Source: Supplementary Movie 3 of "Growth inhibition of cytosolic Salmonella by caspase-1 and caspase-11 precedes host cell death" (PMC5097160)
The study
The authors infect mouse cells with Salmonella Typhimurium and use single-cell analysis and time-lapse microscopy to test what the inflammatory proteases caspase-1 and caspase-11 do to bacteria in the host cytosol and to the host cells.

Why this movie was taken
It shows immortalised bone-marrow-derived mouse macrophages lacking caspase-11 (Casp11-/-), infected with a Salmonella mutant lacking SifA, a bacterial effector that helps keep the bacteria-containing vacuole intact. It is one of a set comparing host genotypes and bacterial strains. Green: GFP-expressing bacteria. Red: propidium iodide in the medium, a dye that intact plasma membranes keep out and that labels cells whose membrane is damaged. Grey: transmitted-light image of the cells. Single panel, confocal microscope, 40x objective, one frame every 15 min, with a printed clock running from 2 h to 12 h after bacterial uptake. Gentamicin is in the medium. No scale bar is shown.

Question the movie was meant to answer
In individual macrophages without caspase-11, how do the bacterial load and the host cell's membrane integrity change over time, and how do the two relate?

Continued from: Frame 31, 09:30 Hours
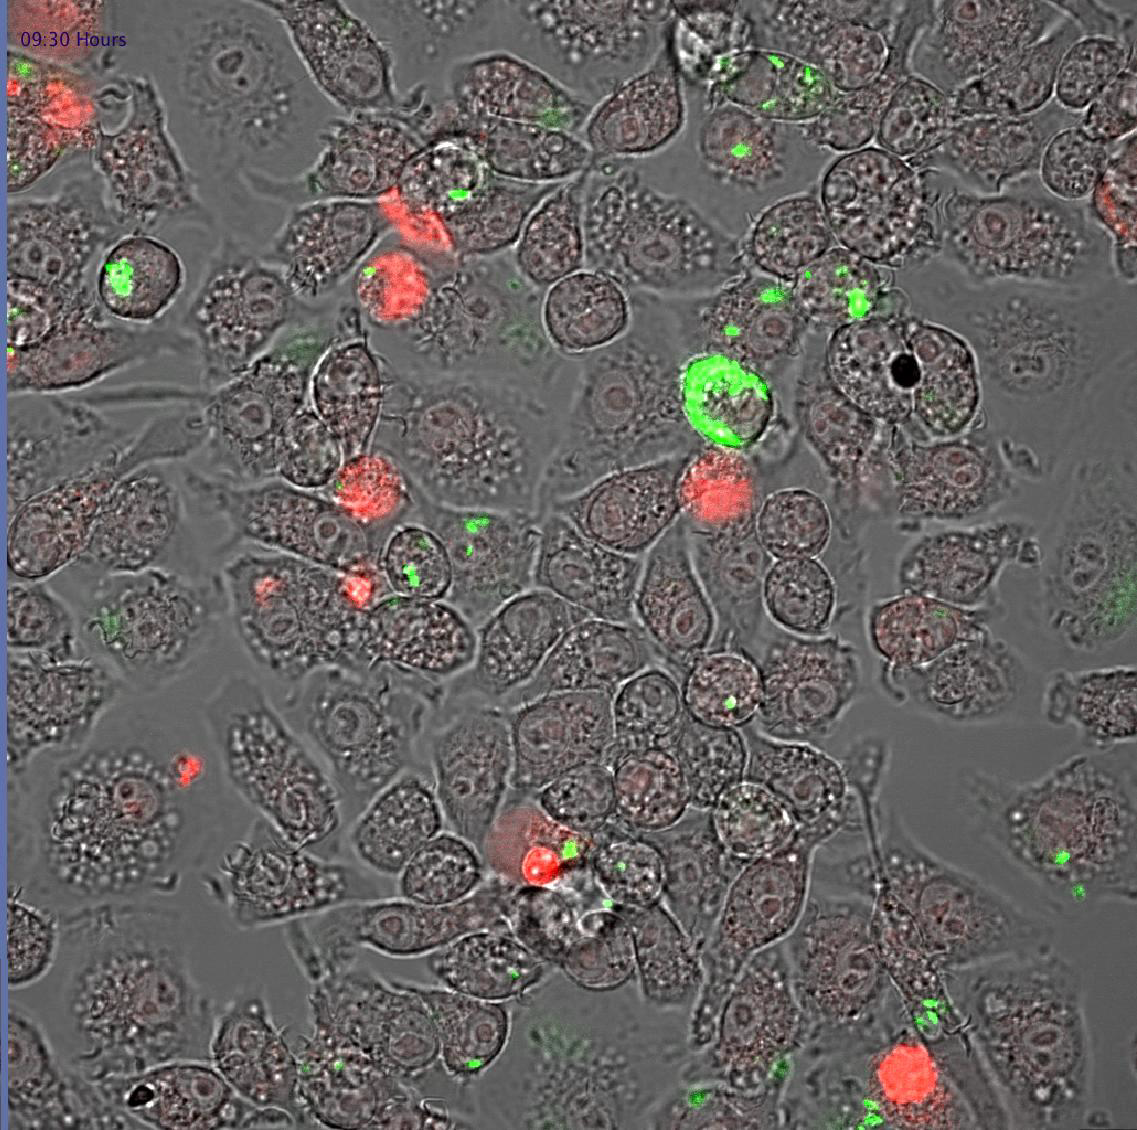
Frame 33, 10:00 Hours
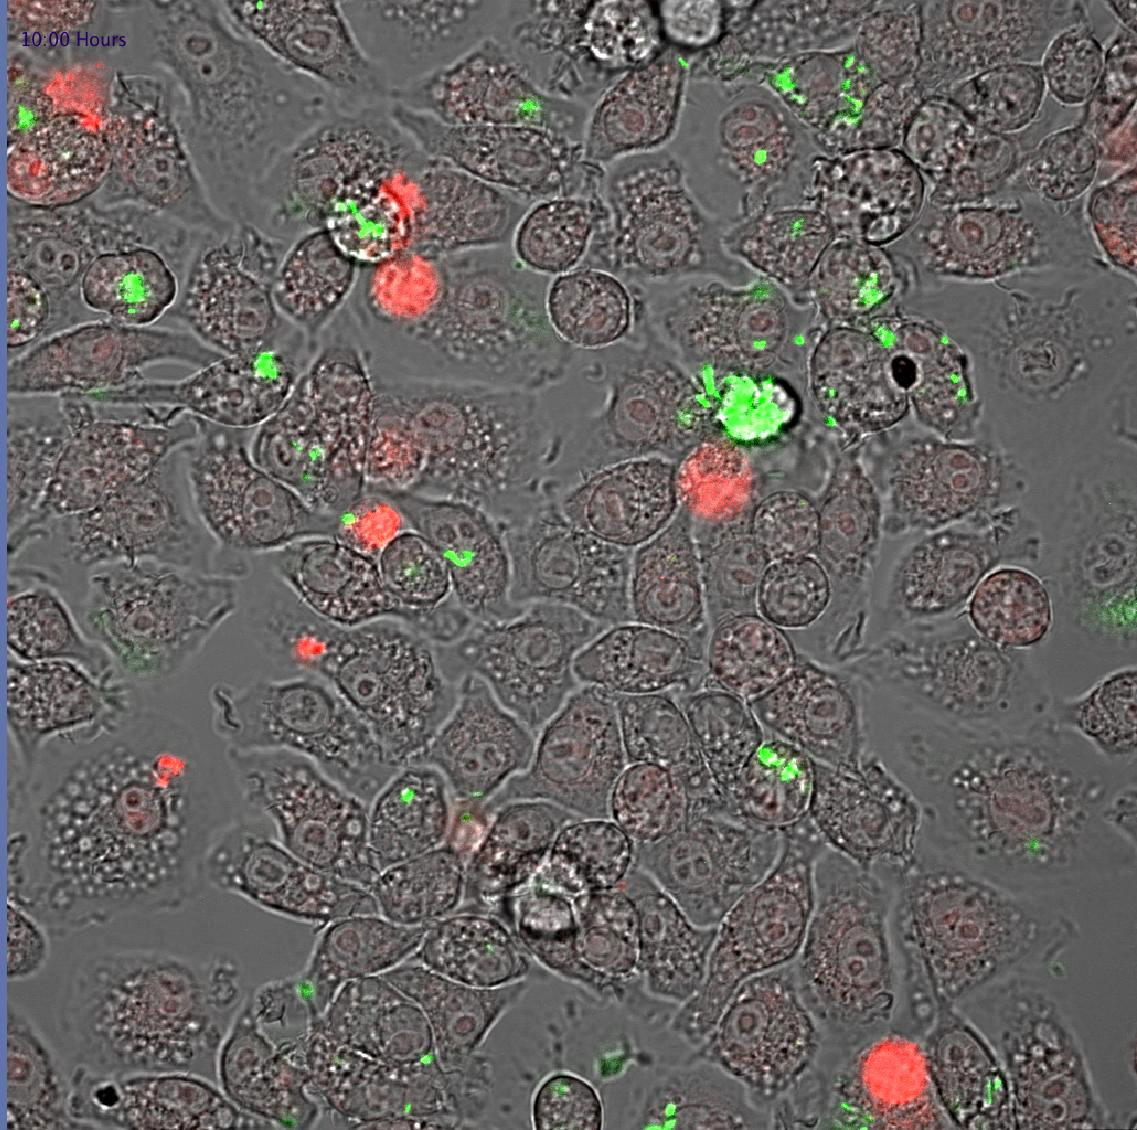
The most heavily infected macrophage is now losing its normal form. Beside the central corpses, its bacterial band becomes a dense mass as the cell surface blebs at 09:45; by 10:00 the host is a contracted, refractile body, with rod-like GFP projecting past its edge toward a neighbour. Bacteria may be escaping or held in membrane extensions as the cell detaches. No propidium iodide is evident, although intense GFP could mask weak staining, so contraction precedes any clear membrane failure. Heavy bacterial growth may be damaging this host, but caspase-1 activity cannot be read here.

Other dye-negative hosts also carry more bacteria: the upper-edge macrophage has many peripheral spots, restoring the case for growth there, and the rounded host beside the upper-left corpses shows branching GFP.

The lightly infected macrophage that lysed by 09:30 is quickly reduced to remains. Its sharp nucleus has broken into patchy staining by 09:45 and only a pale remnant lies among its neighbours by 10:00. The nucleus permeabilised at 07:00, which has few close neighbours, is still large and bright. Crowding macrophages may therefore be clearing remains faster in the cluster, although displacement out of focus could contribute.

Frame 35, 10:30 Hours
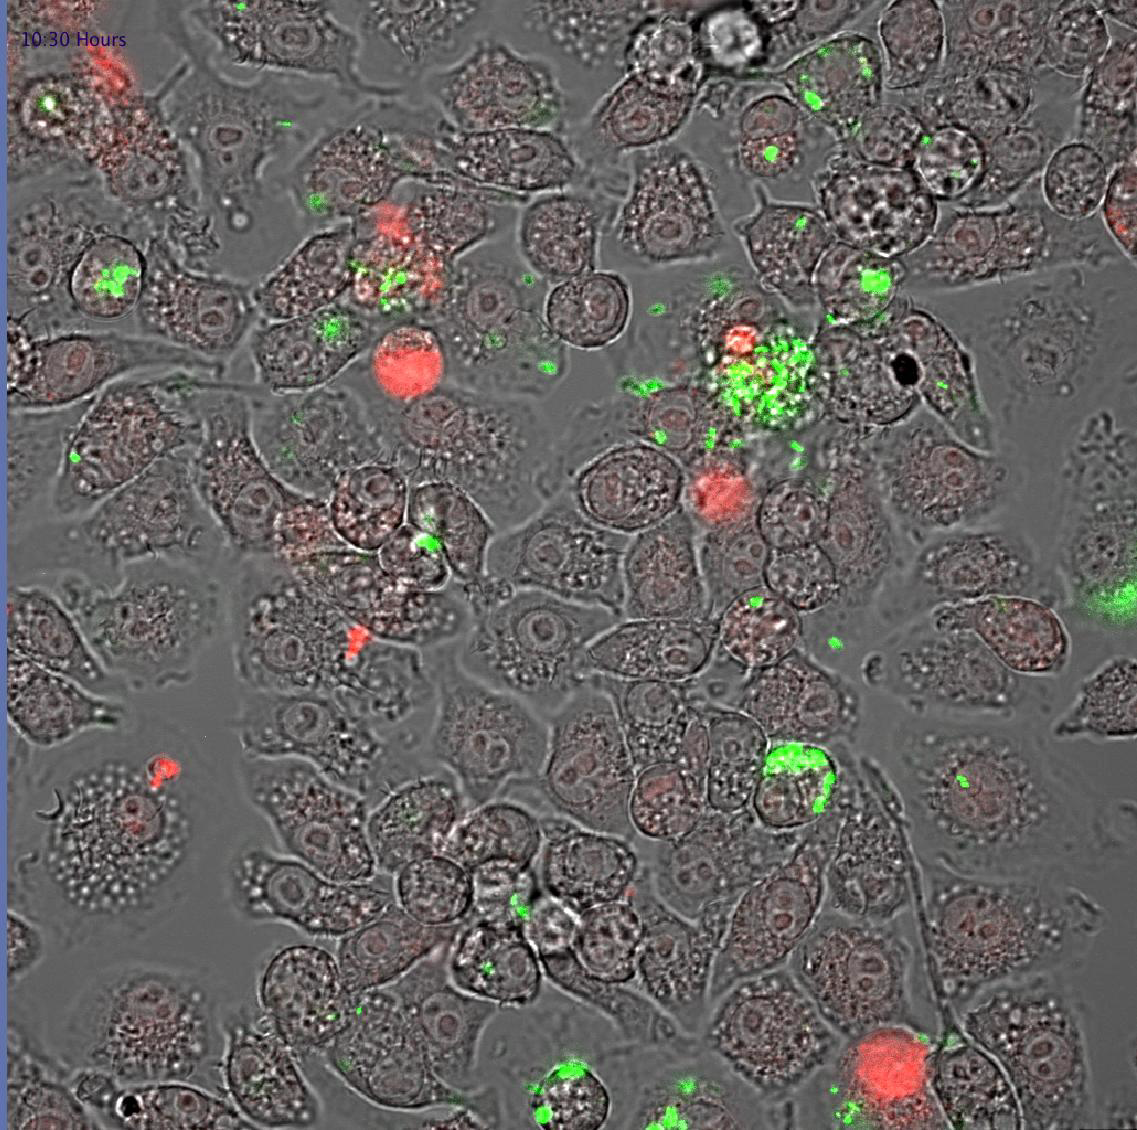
The most heavily infected macrophage now breaks down and loses its membrane barrier, making this the clearest case of heavy bacterial growth preceding permeabilisation. Beside the central corpses, the contracted host has disintegrated by 10:15, its bacterial mass loosening into clusters, some lying over neighbours. By 10:30 its remains are granular and packed with separate rods, and a small, compact body, probably its nucleus, has taken up propidium iodide. Blebbing and contraction came first, unlike the abrupt lysis near 07:00, so bacterial damage, late caspase-1 activation or another death pathway are all possible. Released bacteria are exposed to gentamicin, and whether neighbours ingest any is unclear.

Growth continues elsewhere behind intact membranes: the rounded macrophage right of the lower cluster fills one side with a broad bacterial crescent, and a bottom-edge host gains bright peripheral patches.

The GFP-rich host beside the upper-left corpses loses its refractile outline by 10:15 and becomes granular with patchy dye, possibly a second lysis, though smeared corpse remains could look similar.

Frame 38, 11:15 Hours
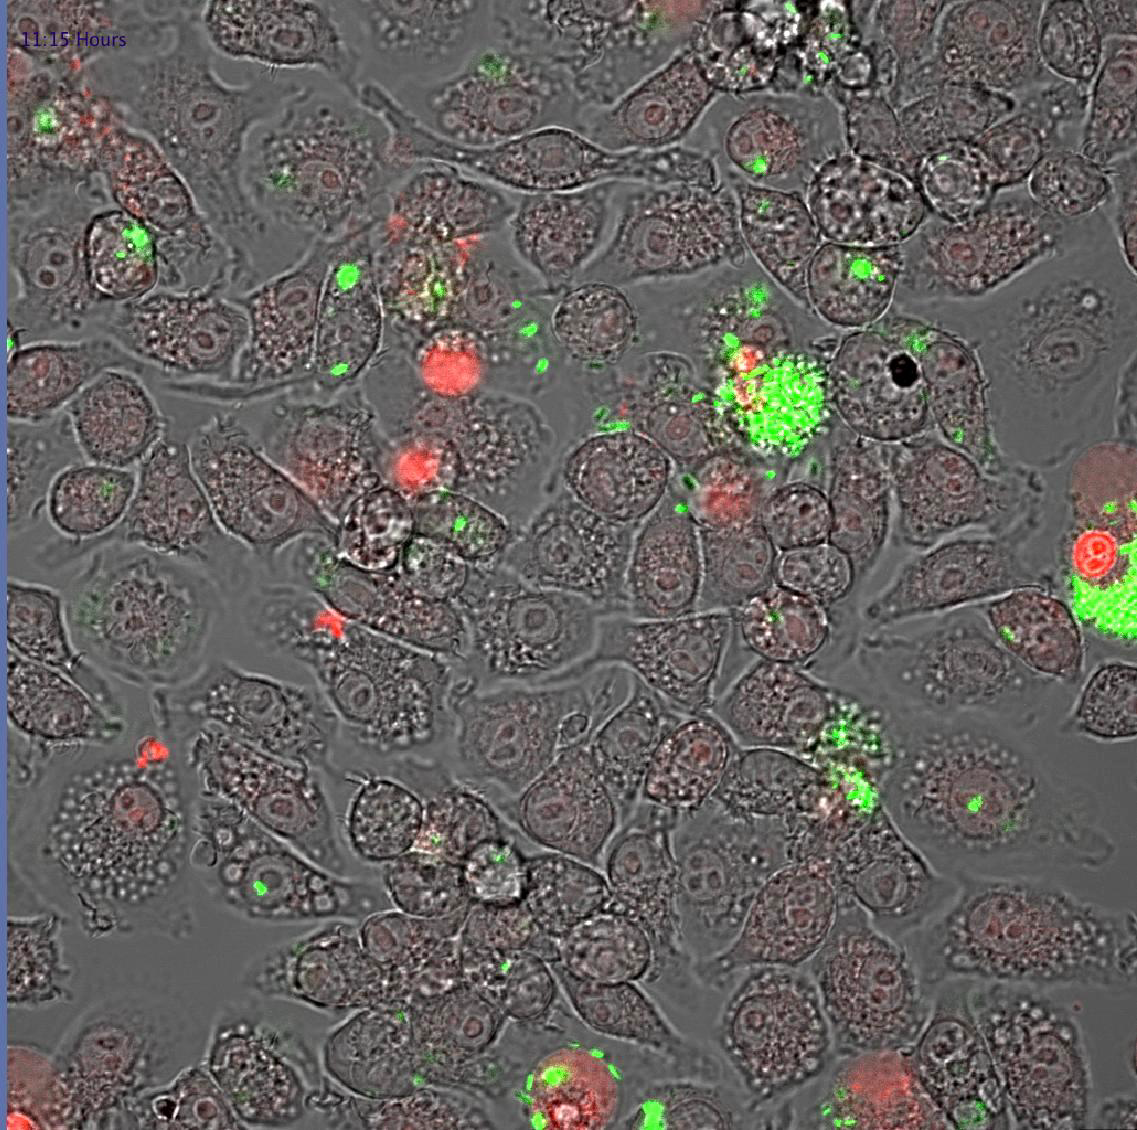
Heavily infected macrophages are now failing in quick succession, so in this group heavy bacterial load precedes membrane loss. The bottom-edge host with peripheral bacteria excludes propidium iodide at 10:45, and the GFP-packed host at the right edge, then out of focus and only partly in view, shows none. By 11:00 each has admitted it and ballooned, with a whole, round nucleus staining in the first-plane view of the right-edge cell and brightening further by 11:15. Swelling with an intact nucleus fits a pore-forming, pyroptosis-like death. Caspase-1 is a candidate, but direct bacterial damage is not excluded.

Other loaded hosts follow the contraction route. The macrophage right of the lower cluster extends its bacterial crescent, then collapses by 11:15 into granular, GFP-rich debris with only faint dye. The upper-edge host rounds, shrinks and blebs without evident staining.

Bacteria in the central host's remains look denser by 11:15, so gentamicin has not visibly reduced them; continued growth or refocusing could explain this. Most lightly infected macrophages still exclude the dye. At the left, one of them, large and rounded at 11:00, is replaced by two smaller round cells by 11:15, probably a division, with GFP visible in one daughter.

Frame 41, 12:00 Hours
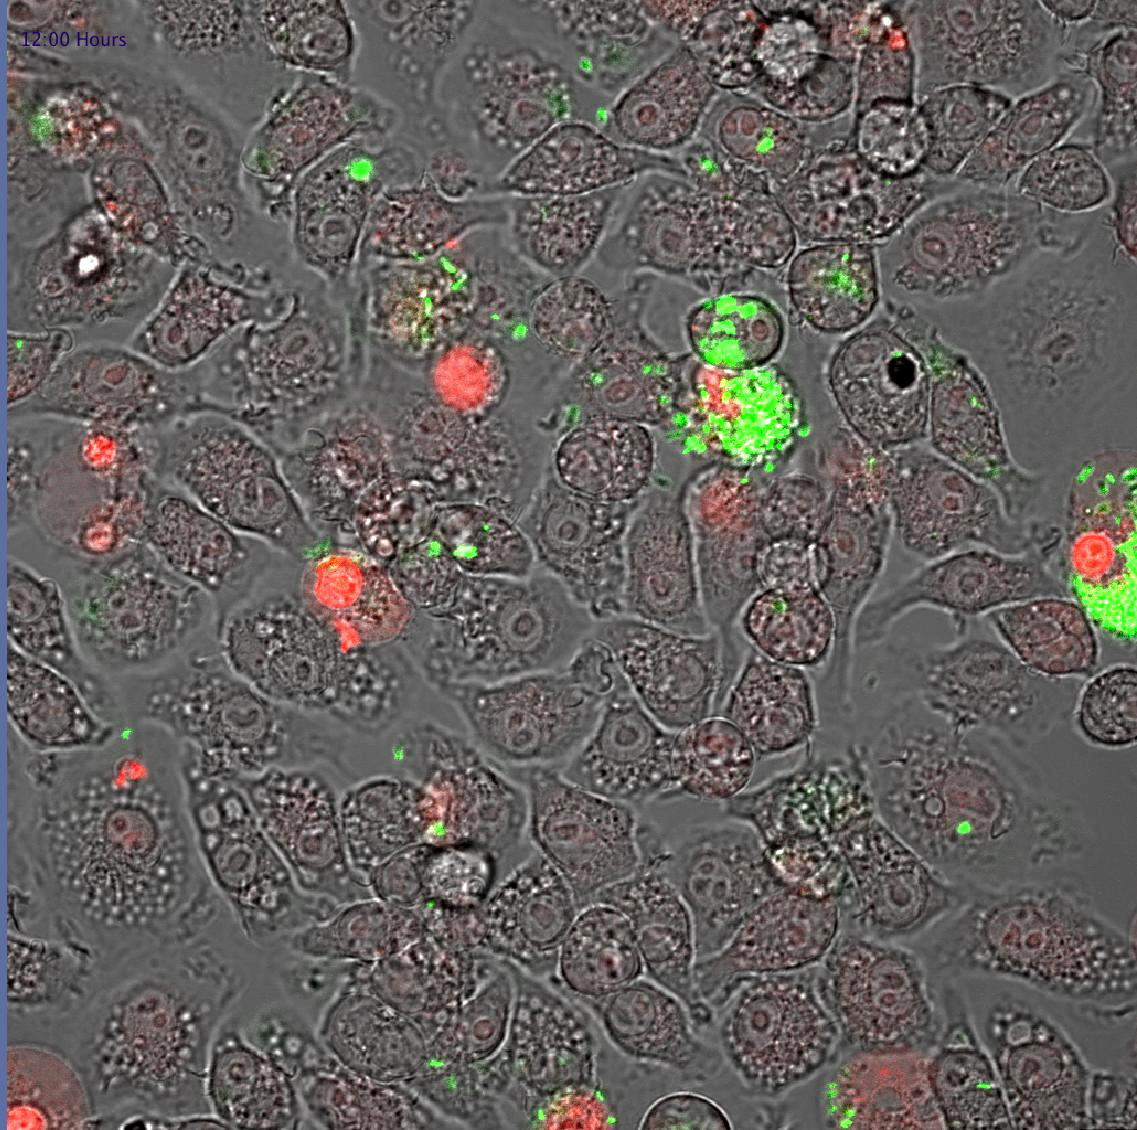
Infection now spreads its effects in two directions: a macrophage touching the disintegrated central host gains bacteria while intact, and lightly infected cells lyse. The neighbour above those remains carries a few GFP spots at 11:15, large patches by 11:45, and by 12:00 is round with a dye-free nucleus. Such a rise in 45 minutes beside released bacteria suggests uptake, perhaps plus replication; rounding and focus could exaggerate it.

At the left, both cells of the pair formed by 11:15 are permeable by 11:30: two small propidium iodide-positive nuclei with a dye-filled balloon swollen between them. These are probably daughters of one lightly infected macrophage, failing together within 15 minutes of separating, perhaps because they shared the trigger or were still joined. Near the left-centre cluster, another host with few bacteria is permeabilised between 11:45 and 12:00, its nucleus bright and whole. Both events fit pyroptosis-like lysis, possibly through caspase-1, so heavy load precedes some deaths but is not required.

GFP fades from the collapsed host right of the lower cluster, through dispersal, gentamicin killing or focus, yet persists in the central and right-edge remains. The rounded upper-left host contracts to a dark body by 12:00 without staining. Most macrophages still exclude dye at 12 h.

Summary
Salmonella lacking SifA often enter the cytosol in other work [PMC11957546]; caspase-11 would normally sense their LPS there and trigger lysis. In these macrophages without caspase-11, the infection starts light: at 2 h most hosts carry few bacteria and exclude propidium iodide, while the corpses present had died before we could see why. Bacterial load stays flat until about 06:15 while the macrophages move and divide, and corpses drift in and out of focus. From 06:45 bacteria expand in a minority of hosts with intact membranes. The clearest of these, beside the central corpses, holds a thick bacterial crescent by 09:00, contracts and blebs from 09:45, and disintegrates by 10:15, with staining of a probable nucleus by 10:30. Other loaded hosts balloon by 11:00 or collapse by 11:15. Lightly infected hosts lyse throughout, by 05:45, 07:00, 09:00 (probable), 09:30, 11:30 and 12:00. Most macrophages remain dye-negative at 12 h. The defences that remain, probably including caspase-1, limit growth in most hosts but not all.

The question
The movie answers this partly. Bacterial load stays low in most macrophages but rises strongly in a few, which keep their membranes closed for hours: the central host is dye-negative from 06:45 through 09:30, and permeable by 10:30. The bottom-edge host is loaded and dye-negative at 10:45, then permeable at 11:00; the right-edge host probably follows the same course. In these cells growth precedes membrane failure. Yet lysis at 05:45, 07:00, 09:30 and 12:00 strikes cells with little or no visible GFP, the first almost five hours before any packed host fails, so load does not solely determine death. In companion movies of the same mutant, one field each, GFP area rises only two- to threefold in wild-type macrophages and some 50- to 90-fold in macrophages lacking both caspases, against five- to eightfold here. There, packed hosts become permeable from about 09:30. This suggests that caspase-11 restrains the bacteria modestly and that caspase-1 restrains them strongly in its absence, but starting loads and cell densities differ. Focus changes, division and corpse turnover prevent firm counts, and nothing identifies the killer.

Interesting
Hosts die in two forms. Some balloon around a whole, bright nucleus (07:00, 09:30, 12:00); others contract and bleb before staining (09:45–10:30). This could reflect pyroptosis versus apoptosis-like death or bacterial damage. I am fairly sure of the forms, not the mechanisms. Caspase-1 and gasdermin D knockouts, with caspase-3 and caspase-8 reporters, would test them.

Division appears to share bacteria unequally, most clearly at 08:00, when one upper-right daughter keeps most of the GFP. Mitosis could thus create lightly infected cells without killing bacteria. It does not protect them: both cells of a probable division at 11:15 are permeable by 11:30. I am moderately confident; three-dimensional imaging with nuclear and membrane labels would allow lineage, load and shared death to be followed.

Bacteria persist in permeable remains, and a touching macrophage gains many by 11:45–12:00. Corpses might shelter bacteria and seed neighbours despite gentamicin. Persistent GFP is clear; viability and transfer are uncertain. Photoconverting bacteria in one corpse, with an inducible viability reporter and blocked phagocytosis, would separate uptake from local growth.

